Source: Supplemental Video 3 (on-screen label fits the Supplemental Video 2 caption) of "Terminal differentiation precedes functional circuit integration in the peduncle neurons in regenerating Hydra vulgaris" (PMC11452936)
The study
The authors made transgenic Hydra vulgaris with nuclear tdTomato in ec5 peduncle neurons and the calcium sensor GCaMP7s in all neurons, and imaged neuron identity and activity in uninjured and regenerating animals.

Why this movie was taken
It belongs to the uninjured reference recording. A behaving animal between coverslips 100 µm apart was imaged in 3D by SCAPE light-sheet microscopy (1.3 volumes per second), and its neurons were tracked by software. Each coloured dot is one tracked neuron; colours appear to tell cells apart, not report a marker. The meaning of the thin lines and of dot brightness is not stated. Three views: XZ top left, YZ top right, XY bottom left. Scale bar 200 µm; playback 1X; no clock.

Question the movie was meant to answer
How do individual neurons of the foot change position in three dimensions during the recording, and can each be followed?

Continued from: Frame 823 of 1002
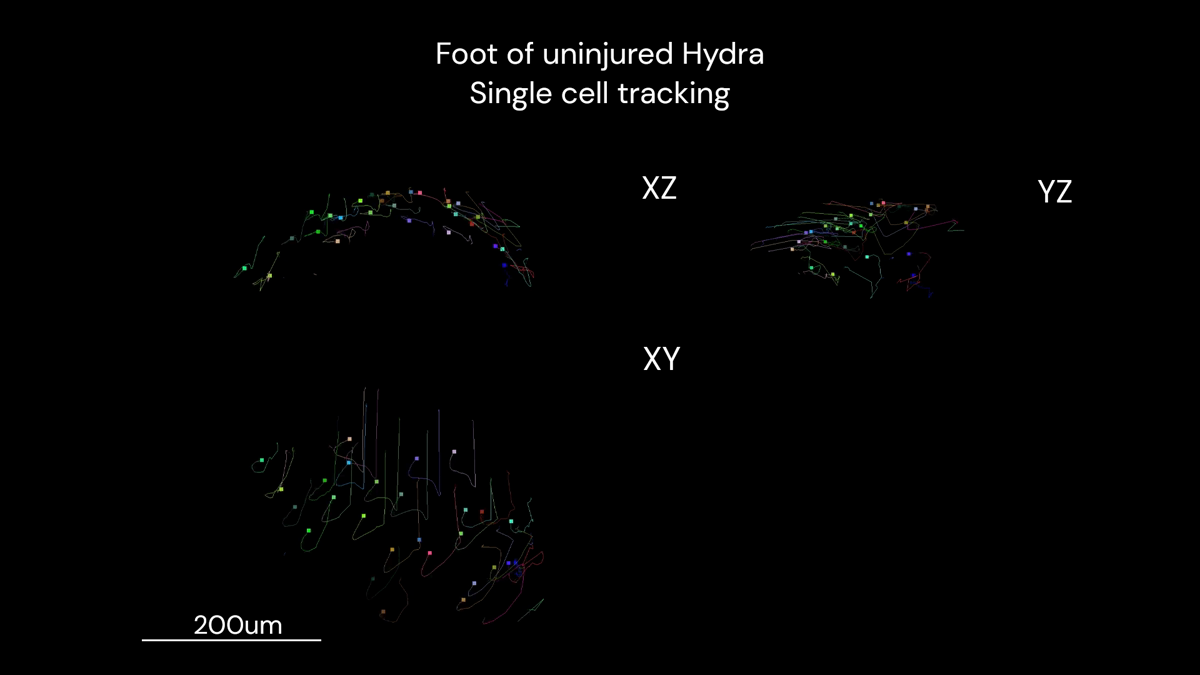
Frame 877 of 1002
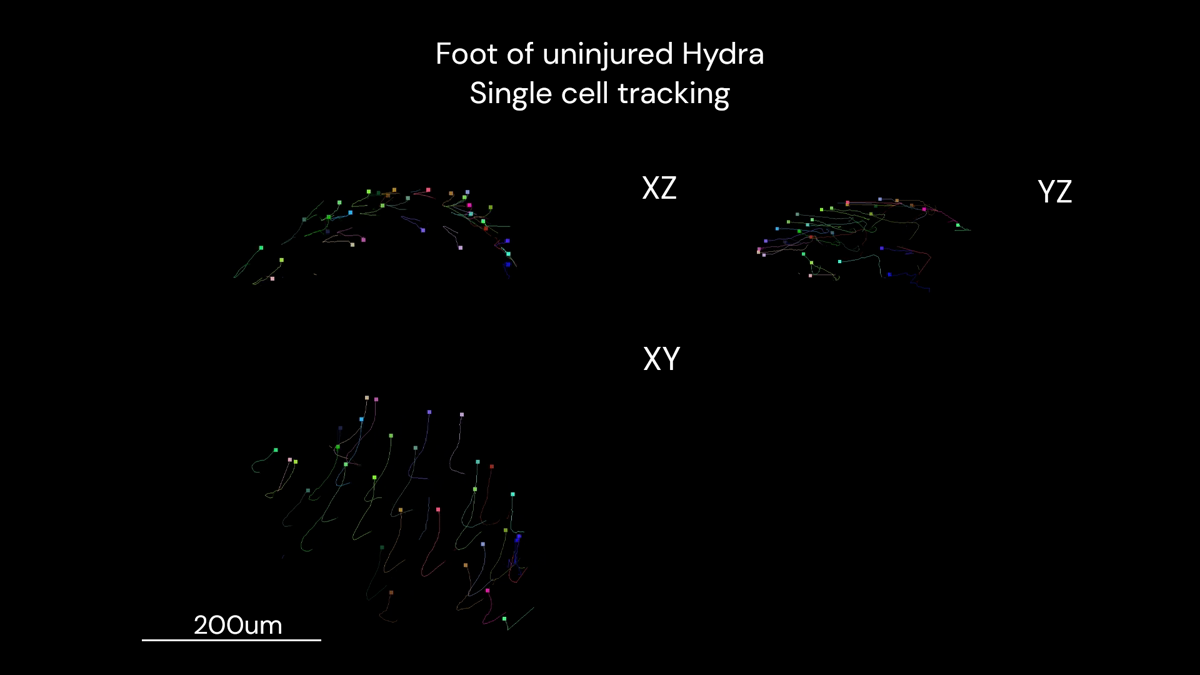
The foot wall keeps recoiling from the two contraction steps and rolls back. From frame 823 most central neurons run forward about 45–55 µm in XY, slowing somewhat near the end, and the front cells nearly regain the level where their paths began before the contraction. The rearmost crown cell advances only about 23 µm, so front–rear spacing grows from roughly 195 to 220 µm: the patch lengthens as well as being carried.

The roll reverses too. Sparse-flank neurons move inward and rise about 20 µm, the crown shifts 10–15 µm toward the dense flank, and some cells there sink.

Contraction took a few frames, whereas this return is gradual. That asymmetry fits active longitudinal shortening followed by muscle relaxation and slow mesoglea recoil, although circular squeezing could help.

The missing front neuron is redetected by 841 beside its neighbour. A sparse-side crown track is lost by then, and new tracks begin on both flanks.

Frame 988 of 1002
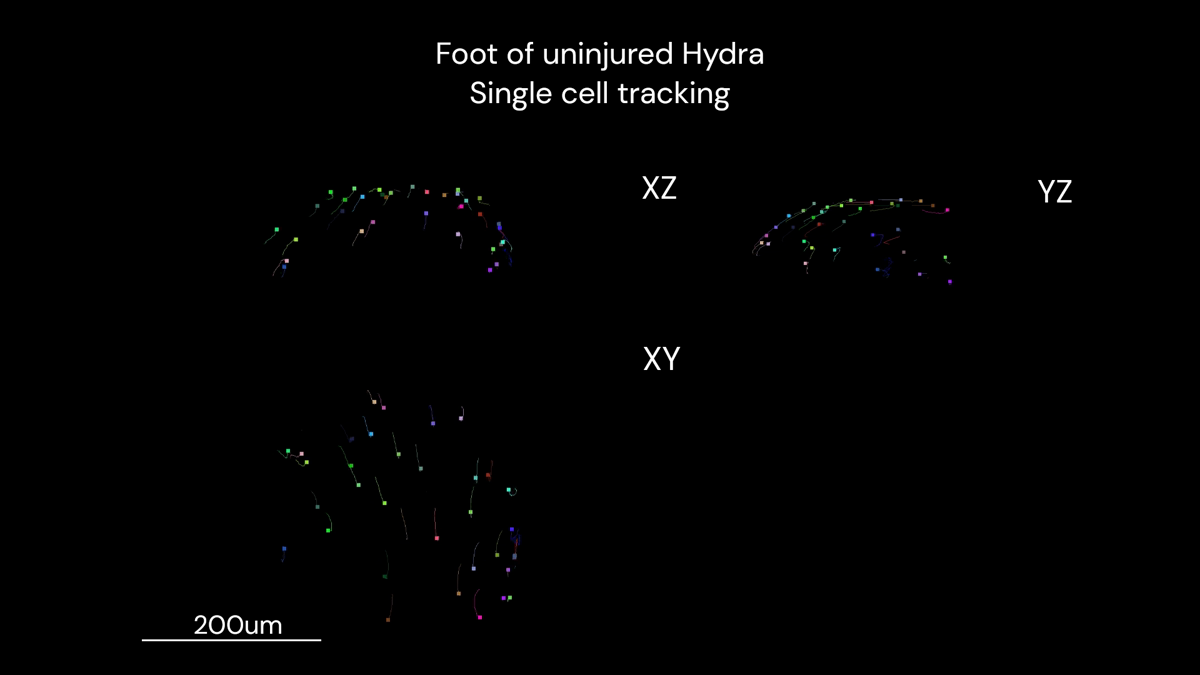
The foot wall ends its recoil and slides gently rearward, yet it lengthens and narrows as it goes, so this is not another contraction pulse; GCaMP7s in these neurons stays at baseline in the fluorescence movie of the same recording. Front neurons creep about 7 µm farther forward and hold to about frame 914, while rear crown cells have already started back. The whole centre then retreats and nearly settles by 951–969. Rear cells finish about 30 µm rearward in XY and front ones only 5–17 µm, stretching a front–rear pair from roughly 220 to 240 µm.

Both flanks move inward, by about 13 µm on the sparse side and up to 10 µm on the dense side, and many of their cells rise 10–20 µm. Front central cells rise 14–20 µm as well, while the rear crown, already near the top of the imaged depth, stays level. A roll would lift one side and lower the other, so narrowing fits better, combined with the sloping front flattening upward. Circular squeezing with relaxed longitudinal muscle is probable, though a rearward pull on a passive wall could contribute.

Most central tracks persist, but one mid-crown neuron is lost by 988, and a far sparse-flank track comes and goes in place, again suggesting intermittent detection.

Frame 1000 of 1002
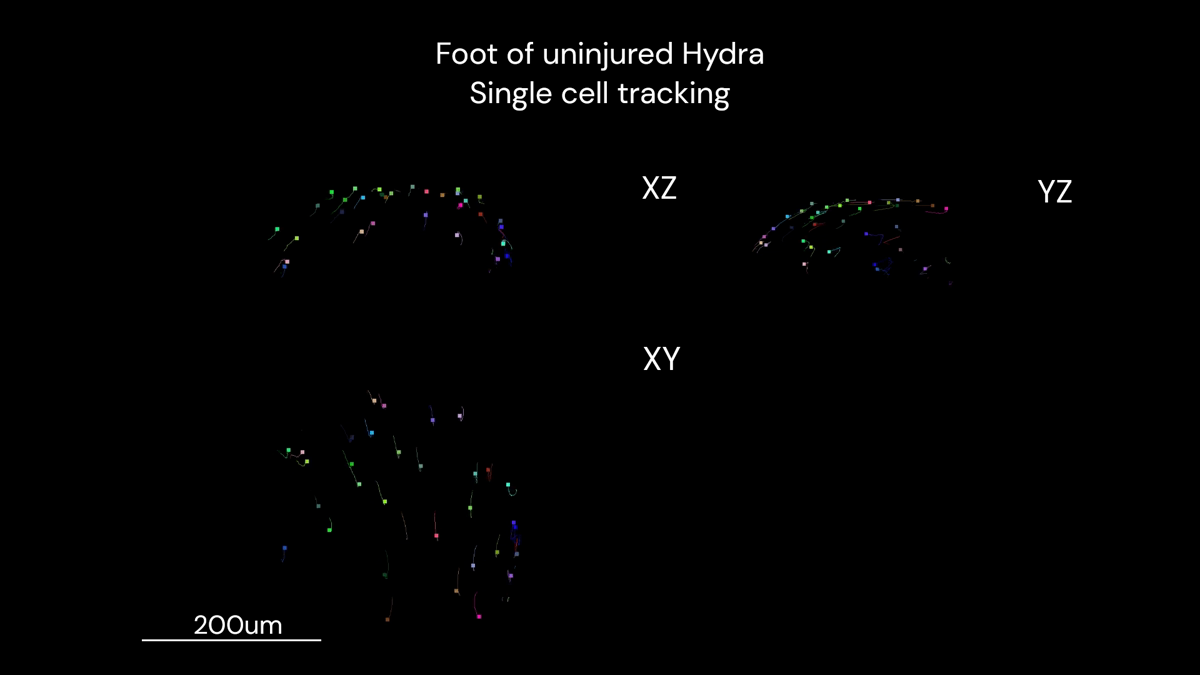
The foot wall almost stops, and its dense flank begins to creep forward, so the rearward slide at frame 988 ends without recoil or a new contraction. Dense-flank neurons advance about 3–8 µm in XY, most crown cells 1–3 µm and sparse-flank cells about 1 µm or less, with almost no depth change. Front–rear spacing stays near its stretched value. This gradient suggests a slight rotation or one-sided bend, perhaps as tone or mesoglea tension eases on that side, but the shifts approach tracking noise.

Even now, the dense flank is hard to follow. Two neighbouring rear neurons are lost one after the other by frame 996, a deep neuron is probably redetected on its tangled old path, and another track steps 13 µm rearward while its neighbours edge forward, probably a linking error. The missing mid-crown neuron has not returned.

Over the movie, most central neurons could be followed through large deformations, marginal ones only intermittently.

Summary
The Hydra foot is a muscular tube, and its neurons ride in the moving wall rather than migrating. Longitudinal muscle shortens the tube and circular muscle narrows it (PMC10942621); elastic mesoglea stores strain (known from other work). The wall first moved forward, was drawn back by 61–83, then swung forward (83–175), swayed sideways by 217, and lengthened and narrowed by 313. It contracted abruptly at 335–340, with front–rear spacing falling from about 225 to 155 µm, and was pulled farther rearward by 361. After partial recoil it was drawn back again and rested near 451. A long forward swing re-extended it by 607, followed by a gentle rearward slide to 760. Smaller contraction steps came at 763 and 767, then a roll, gradual recoil to 877 and renewed lengthening to about 240 µm by 988. This movie shows no activity, but the paper's fluorescence movie of the same recording does: GCaMP7s in these neurons is high around frames 1–60, in repeated pulses from 337 to about 450, and once at 763, and near baseline during the later extension phases. Contraction-burst firing therefore probably drove the rearward pulls, and relaxation the slow returns. There is no clock; each imaged volume is held for three frames, so at 1.3 volumes per second the movie would span roughly 4 minutes.

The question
The movie answers this partly. It clearly shows that neurons move together in three dimensions, by tens of micrometres and up to about 130 µm in one event (335–340), mostly keeping neighbour order. They also move 10–30 µm in depth along the curved wall (frames 313, 733, 823). Most central neurons can be followed through these deformations, but not every cell can. Two close front neighbours are detected in turn from 203–210 and probably swap identity near 265; a likely linking error appears at 755–760; marginal tracks drop out repeatedly (431–502, 996). In the fluorescence movie nearly all dots lie on tdTomato nuclei, which supports detection, but track colour alone does not prove continuity.

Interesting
1. Contraction takes a few frames, but recovery takes tens (335–340, 763–767 against 823–877). The calcium signal returns to baseline by about 475 and 800, before most of the recovery, which fits active shortening followed by muscle relaxation and mesoglea recoil. I am sure of the asymmetry and fairly sure that no contraction firing accompanies the recovery, less sure what powers it. Blocking circular muscle activity or softening the mesoglea, while recording calcium in muscle, would test it.

2. Mid-foot neurons move more than front ones in the first volume of the large contraction (335–337), suggesting contraction starts behind the front and spreads. Confidence is low: the neurons light up within the same volume, the contraction at 763 shows no such lag, and each volume takes about 0.8 s to scan. Faster imaging of muscle calcium along an identified body axis would show whether a wave exists.

3. The wall deforms unevenly: one flank climbs and moves inward as the other sinks and moves outward (to about 804), then this reverses by 877. The roll grows while calcium fades, so one-sided relaxation could twist the tube, though a pull from the body or coverslip constraint could too. I am moderately sure of the roll, unsure of its source. Whole-body imaging in a wider chamber, with muscle calcium compared between sides, would separate these.

